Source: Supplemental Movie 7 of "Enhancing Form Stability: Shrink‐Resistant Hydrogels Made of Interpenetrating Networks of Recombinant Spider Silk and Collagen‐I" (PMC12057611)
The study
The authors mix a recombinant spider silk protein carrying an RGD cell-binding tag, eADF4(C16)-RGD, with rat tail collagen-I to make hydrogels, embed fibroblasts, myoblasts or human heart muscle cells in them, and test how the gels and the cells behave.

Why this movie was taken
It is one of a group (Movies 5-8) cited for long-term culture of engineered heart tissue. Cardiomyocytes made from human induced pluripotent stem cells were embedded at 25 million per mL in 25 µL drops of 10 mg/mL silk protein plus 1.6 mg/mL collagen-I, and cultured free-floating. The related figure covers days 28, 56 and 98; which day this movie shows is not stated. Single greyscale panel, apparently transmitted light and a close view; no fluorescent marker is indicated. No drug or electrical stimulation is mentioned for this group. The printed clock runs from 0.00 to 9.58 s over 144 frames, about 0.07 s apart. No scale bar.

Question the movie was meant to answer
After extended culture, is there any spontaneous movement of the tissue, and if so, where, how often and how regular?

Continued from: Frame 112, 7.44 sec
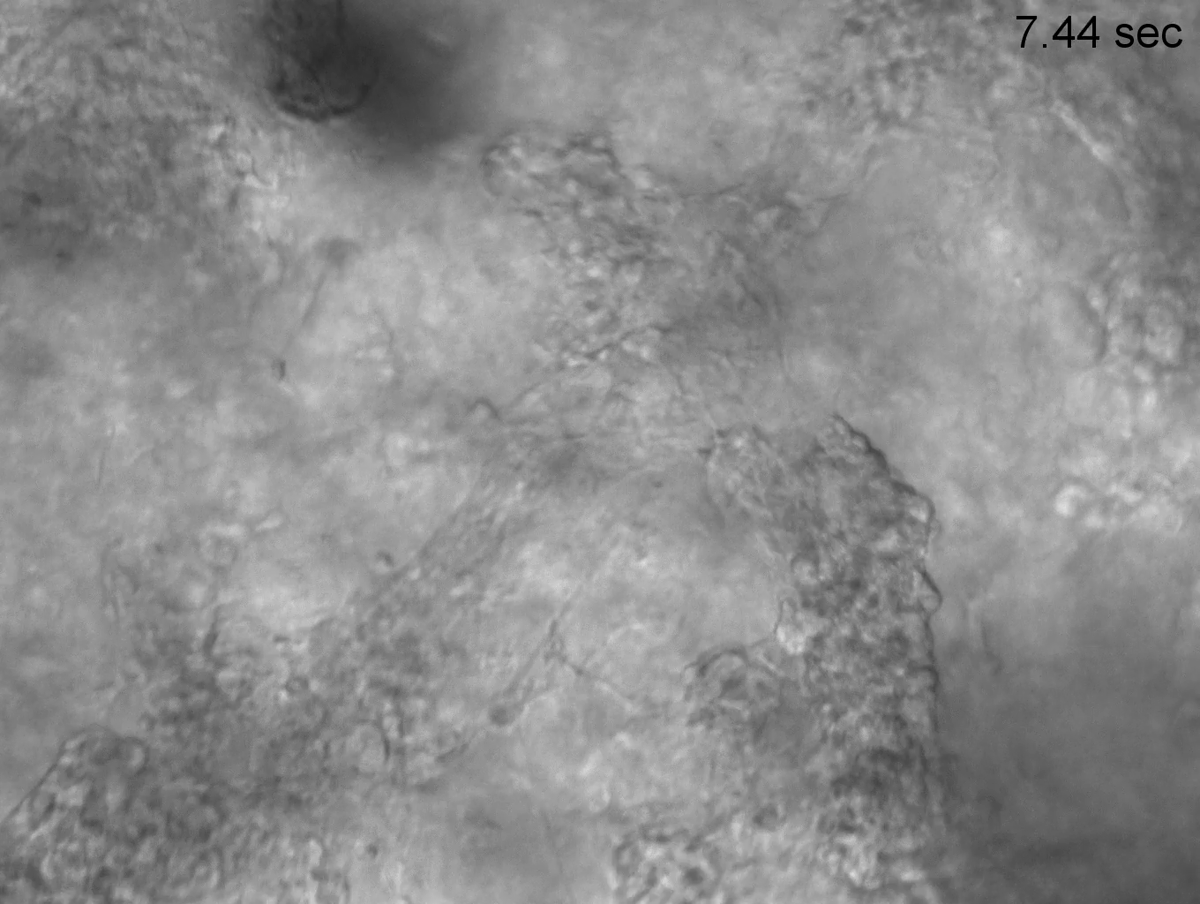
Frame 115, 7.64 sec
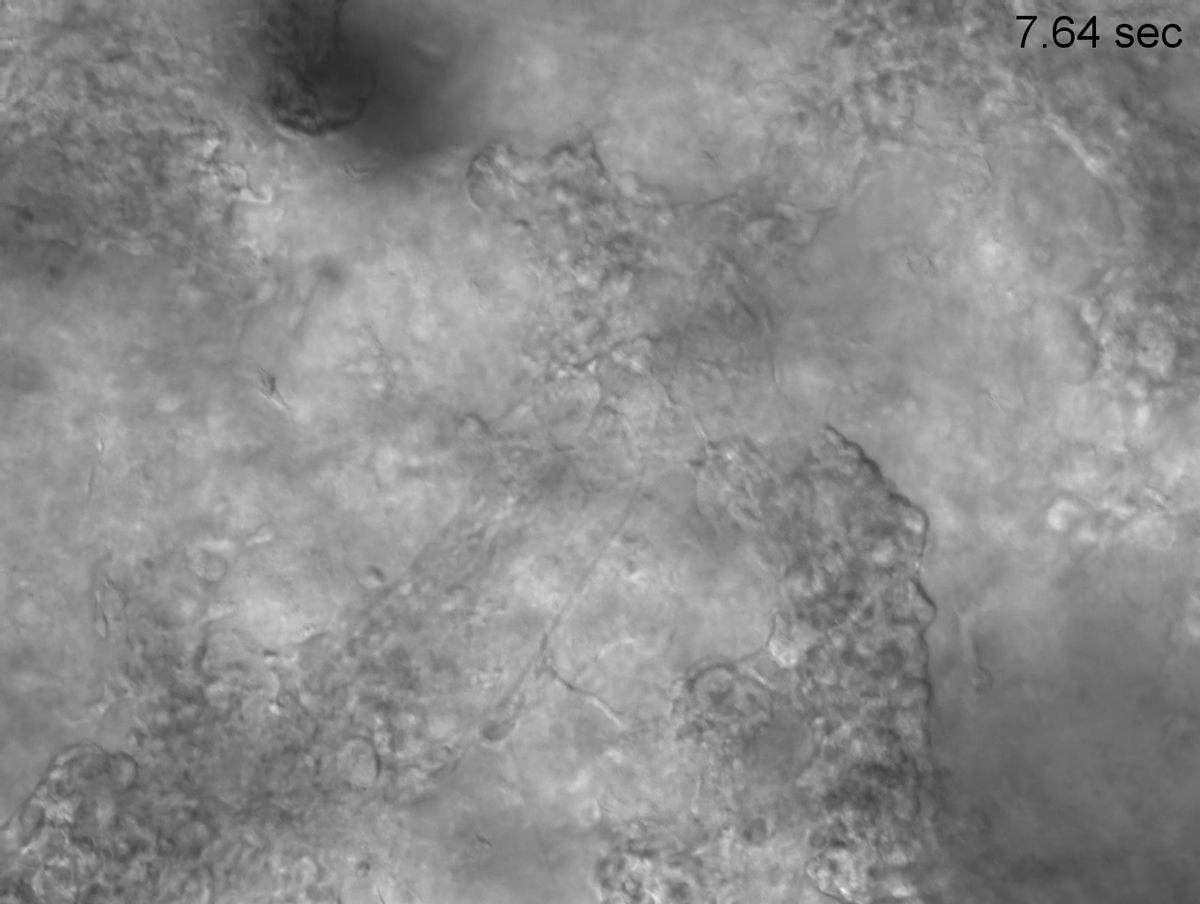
The fifth beat is running out as the cardiomyocytes finish most of their lengthening. The streaking of 7.44 s has gone, and the tissue now returns in small steps through 7.64 s, about 0.5 s after peak shortening. Beats three and four reached this slow tail after the same delay, so the whole contraction-relaxation cycle still repeats closely, with no sign of a weakening or early beat.

The upper cluster moves somewhat further than the bordered cluster's outer edge, slightly reopening the gap between them. The dark mass, lower cluster and strand's rounded body share part of that drift, as in beat four, which suggests broad settling of a continuous gel, probably driven partly by tissue outside the view. The long strand is straight again and still joined to its body. In the clearer matrix beside the upper cluster, a small spindle with fine tips comes into focus, so sparsely populated gel also moves in depth; whether it is a cell is uncertain. Full rest is not yet shown.

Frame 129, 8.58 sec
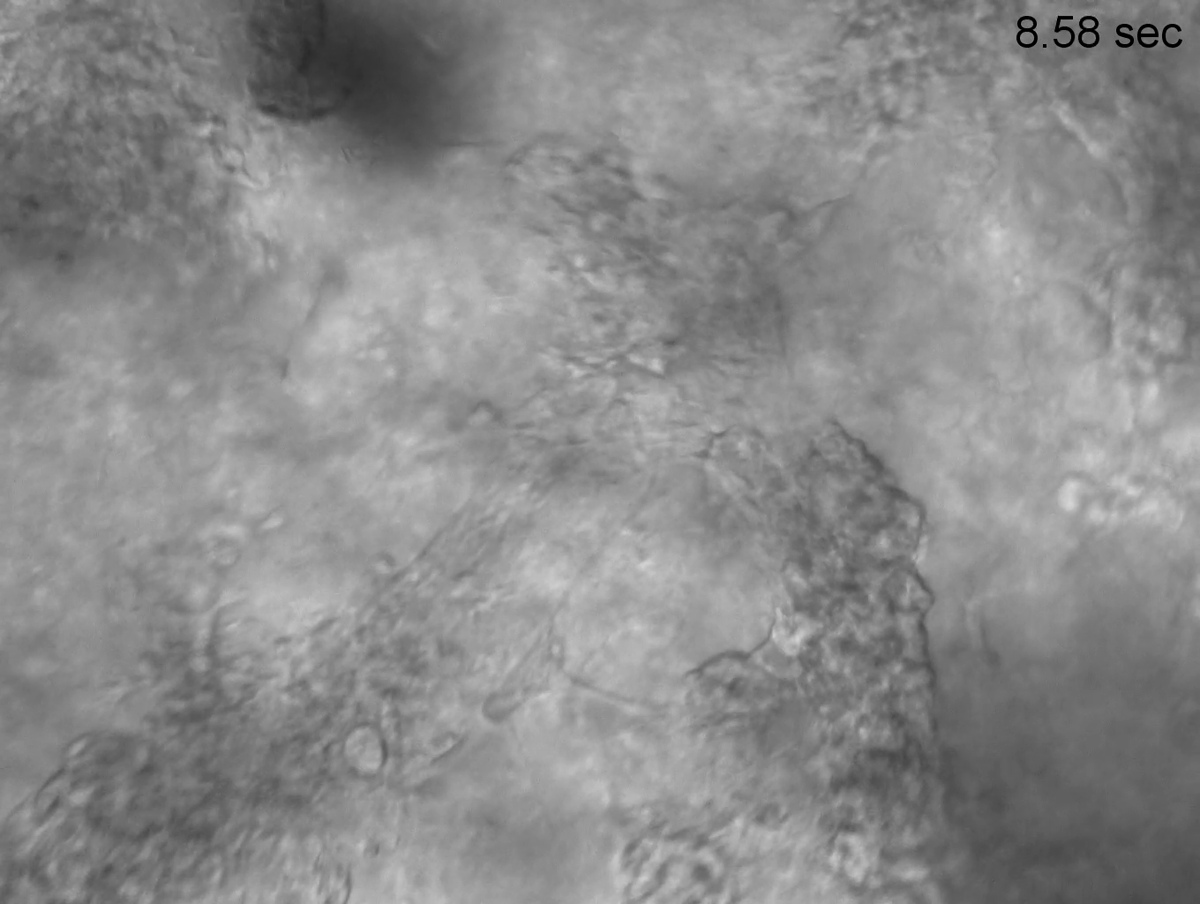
The cardiomyocytes have rested and begun a sixth beat, giving a fifth onset interval of about 1.7 s. Cells keep nearly the same arrangement from about 7.8 to 8.24 s, apart from slow shared creep, confirming the end of the beat left open earlier; pacemaking cells are probably depolarising toward threshold. Six evenly spaced onsets without a missed or extra beat fit one common rhythm at roughly 36 per minute.

At 8.44 s the upper cluster has begun to shift and soften. The dark mass and the bordered cluster's upper edge start moving in the same frame, so no leading region can be resolved. By 8.58 s the upper cluster streaks toward the bordered cluster, the dark mass moves oppositely and the lower cluster streaks too. The bordered cluster's inner lobe moves toward the outer edge while the upper edge draws inward, so the cluster narrows from both sides, as expected if its own cells shorten. The strand from branch point to inner lobe swings flatter and keeps its shallow curve, as in beat five. The small spindle loses definition, showing that sparse gel is carried along, partly in depth.

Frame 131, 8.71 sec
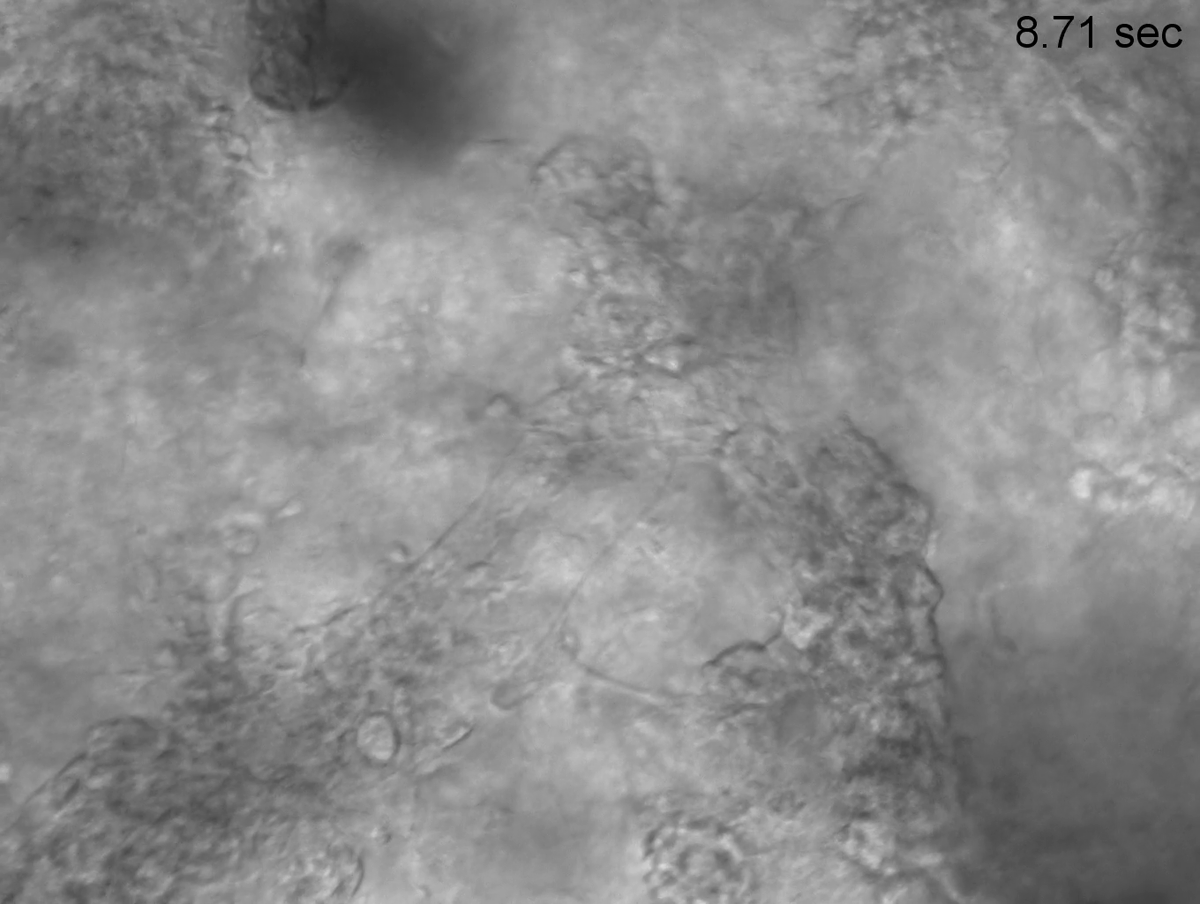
The cardiomyocytes are still shortening in the sixth beat. The upper cluster keeps sliding toward the bordered cluster through 8.71 s without reversing; it moves fastest around 8.58 to 8.64 s and slightly less in the second step, when its streaked cells become more distinct. Cross-bridges are probably nearing a balance with the stretched matrix. Earlier spacing puts peak shortening near 8.83 s, not yet reached.

The upper cluster again travels about twice as far as the upper part of the bordered cluster's outer edge, while the dark mass draws away. That edge gives more toward its lower end, where the neighbouring cells also shift clearly, so its anchorage is probably uneven. The bordered cluster's upper inner lobe blurs, as in beats four and five, consistent with movement in depth. The strand from the branch point lengthens slightly toward the lower inner lobe but stays curved, so tension in it remains uncertain. The small spindle is carried along, showing that sparse gel still transmits pull.

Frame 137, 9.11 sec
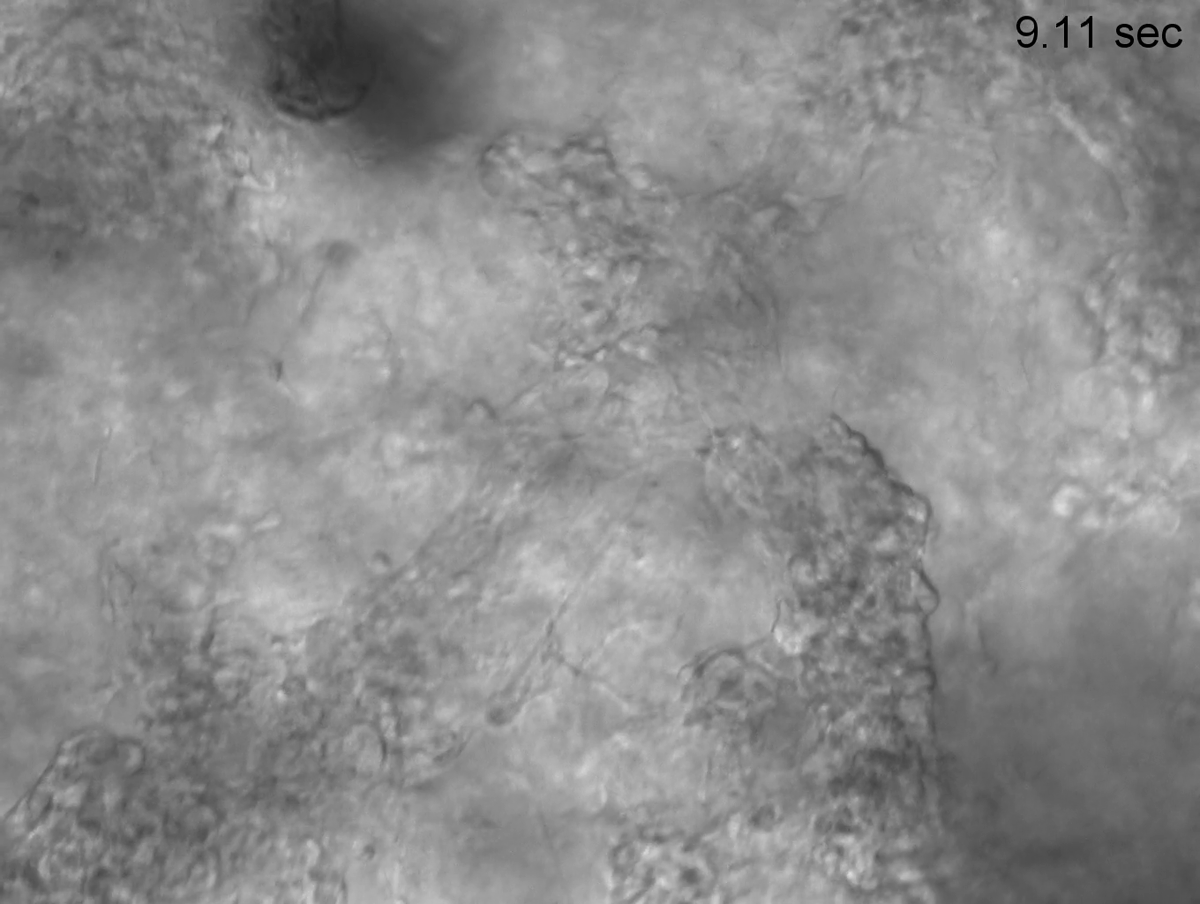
The sixth beat has peaked and the cardiomyocytes are lengthening again. The tissue nearly holds its furthest position from about 8.78 to 8.84 s, as predicted, giving a fifth peak-to-peak interval of about 1.7 s. Release starts gently by 8.91 s, and the upper and lower clusters streak by 8.98 to 9.04 s. This is the same delay as before, so calcium clearance and matrix recoil probably still follow the same course.

The upper cluster retreats toward the dark mass, which swings to meet it. The bordered cluster's upper outer edge barely shifts but regains its crisp outline, while its lower end and inner lobe recoil clearly. The return therefore supports uneven anchorage along that edge. The long strand reappears and the lower cluster's rounded cell fades, as in earlier relaxations.

At this rhythm the next onset would fall near 10.1 s, after the recording ends, so any new contraction before then would be an early beat.

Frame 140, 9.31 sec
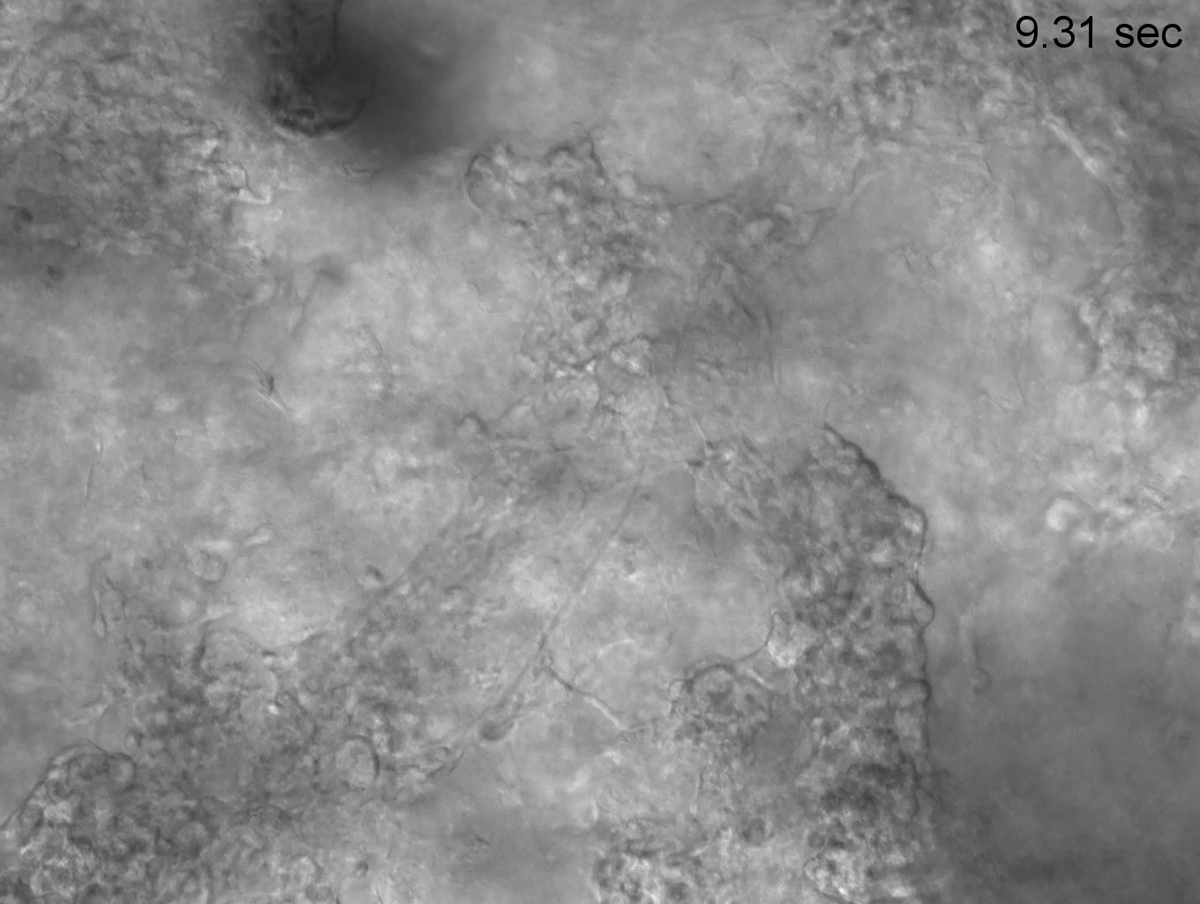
The sixth beat is running down as the cardiomyocytes finish lengthening. The upper cluster keeps retreating from the bordered cluster through 9.31 s, but its last step is smaller than the two before. This tail again falls about 0.5 s after peak shortening, so relaxation still shows no sign of prolongation. Late cross-bridge detachment and viscoelastic recoil of the matrix probably both contribute.

The upper cluster moves less than twice as far as the bordered cluster's upper outer edge, which now shifts visibly after barely moving during fast recoil. The lower cluster, the strand's rounded body and part of the dark mass's motion share this drift, so broad settling of the continuous gel has again replaced local deformation. The lower cluster's rounded cell regains its outline, the long strand straightens into view still joined to its body, and the small spindle's fine tips reappear. Dense and sparse regions are thus returning to their resting depth together. No early beat has appeared, but full rest is not yet shown.

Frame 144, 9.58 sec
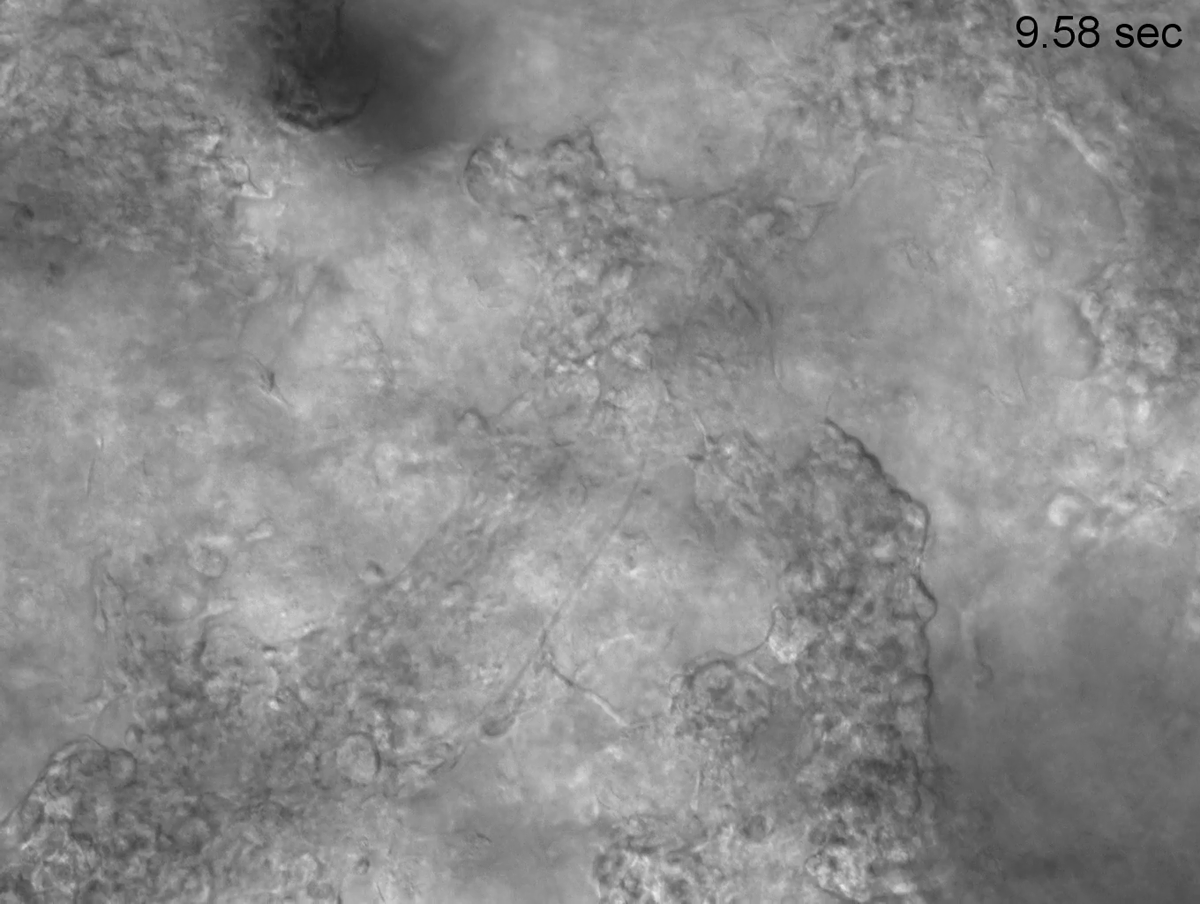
The cardiomyocytes have finished their sixth relaxation and returned to their resting arrangement. After 9.31 s the upper cluster, bordered cluster, strand's rounded body and small spindle soon stop following the recoil and creep slowly back together, against the direction in which the tissue had just been settling. The recoil therefore overshot slightly, as after earlier beats. This shared creep without deformation fits a viscoelastic or free-floating piece settling, while pacemaking cells probably begin depolarising toward the next threshold. The long strand remains joined to its body, so the link shows no visible break after six beats.

No early contraction appears before the recording ends, as expected if the next onset falls near 10.1 s. The tissue therefore beats spontaneously and regularly over these ten seconds, about every 1.67 s or 36 times per minute, and the movement reaches all the dense clusters and the sparse gel. One shared rhythm is clear, but not its source. In other cardiomyocyte clusters the synchronised interval was longer than that of most member cells, so the fastest pacemaker need not set it [PMC8178324]. Motion alone cannot separate electrical from mechanical coupling or establish longer-term stability.

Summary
Human iPSC-derived cardiomyocytes in the silk-collagen gel beat spontaneously throughout the recording. They completed six contractions, with peak shortening near 0.46, 2.16, 3.83, 5.50, 7.15 and 8.82 s. Each cycle took about 1.67 s: shortening over roughly 0.4 s, most lengthening within the next 0.5 s, a slight overshoot, then slow shared creep with little deformation before the next beat. Pacemaking cells probably drifted to threshold during these pauses. Calcium release would then drive shortening, and calcium removal, with recoil of the strained matrix, would allow lengthening; neither was measured.

In each beat the upper cluster slid toward the bordered cluster. The dark mass above it first moved the opposite way, then turned about 0.2 s before the rest. The bordered cluster narrowed, its inner lobe moving further than its outer edge. Dense regions shrank by about 8-15% in projected area from onset to peak, while three clearer gel patches changed by 2% or less. Strands, single rounded cells and sparse gel were carried along, partly in depth. Internal arrangement recovered after each beat without visible detachment. The whole field crept sideways almost uniformly, over five beats by about a sixth of the upper cluster's excursion, perhaps because the free-floating drop drifts.

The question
Yes, the tissue moves spontaneously. Movement reaches dense clusters and sparse gel. It is largest at the tip of the upper cluster and in the clusters along the lower margin, and smallest at the upper outer edge of the bordered cluster and in the dark mass. It recurs about every 1.67 s (36 per minute), with five peak intervals of 1.65-1.70 s, equal within the 0.07 s sampling, no extra or missed beat, and an upper-cluster excursion that varies by only about 5% over beats two to six. Pauses (1.0-1.6, 4.4-5.1, 7.8-8.24 s) contrasted with peaks (2.14, 3.75-3.82, 5.43-5.49 s) show this best.

The movie answers occurrence, rate and short-term regularity clearly. It answers location in part: local shrinkage points to active cells in several dense clusters, but passive squeezing and tilt in depth are not excluded. Ten seconds and an unstated culture day cannot show stability or change with age.

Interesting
1. The upper cluster, the dark mass and the bordered cluster's upper edge start moving within one frame (0.07 s) at every onset examined. The upper cluster only seems to lead because it moves further. Near-simultaneous starts fit electrical coupling, but cardiac spheroids can also synchronise through a shared mechanical support alone [PMC8313529]. Fast calcium or voltage imaging with motion tracking, then repeated with a myosin inhibitor, would separate them.

2. The gel between the upper cluster and the dark mass stretches by about a third in projected area in each beat and recovers, while the clusters shrink. The opposed early motion and the stretch are clear; the force sources on each side are a guess. Embedded beads for strain mapping, with sarcomere staining, would test this.

3. The bordered cluster's upper outer edge first draws inward, toward the upper cluster, then yields only a little outward, and the edge gives more toward its lower end. Cells there probably shorten themselves, against uneven anchorage or stiffness. Confidence is moderate, since motion in depth confounds it. Local indentation, staining for collagen, silk, integrin and fibroblast markers, and volumetric imaging could test it.

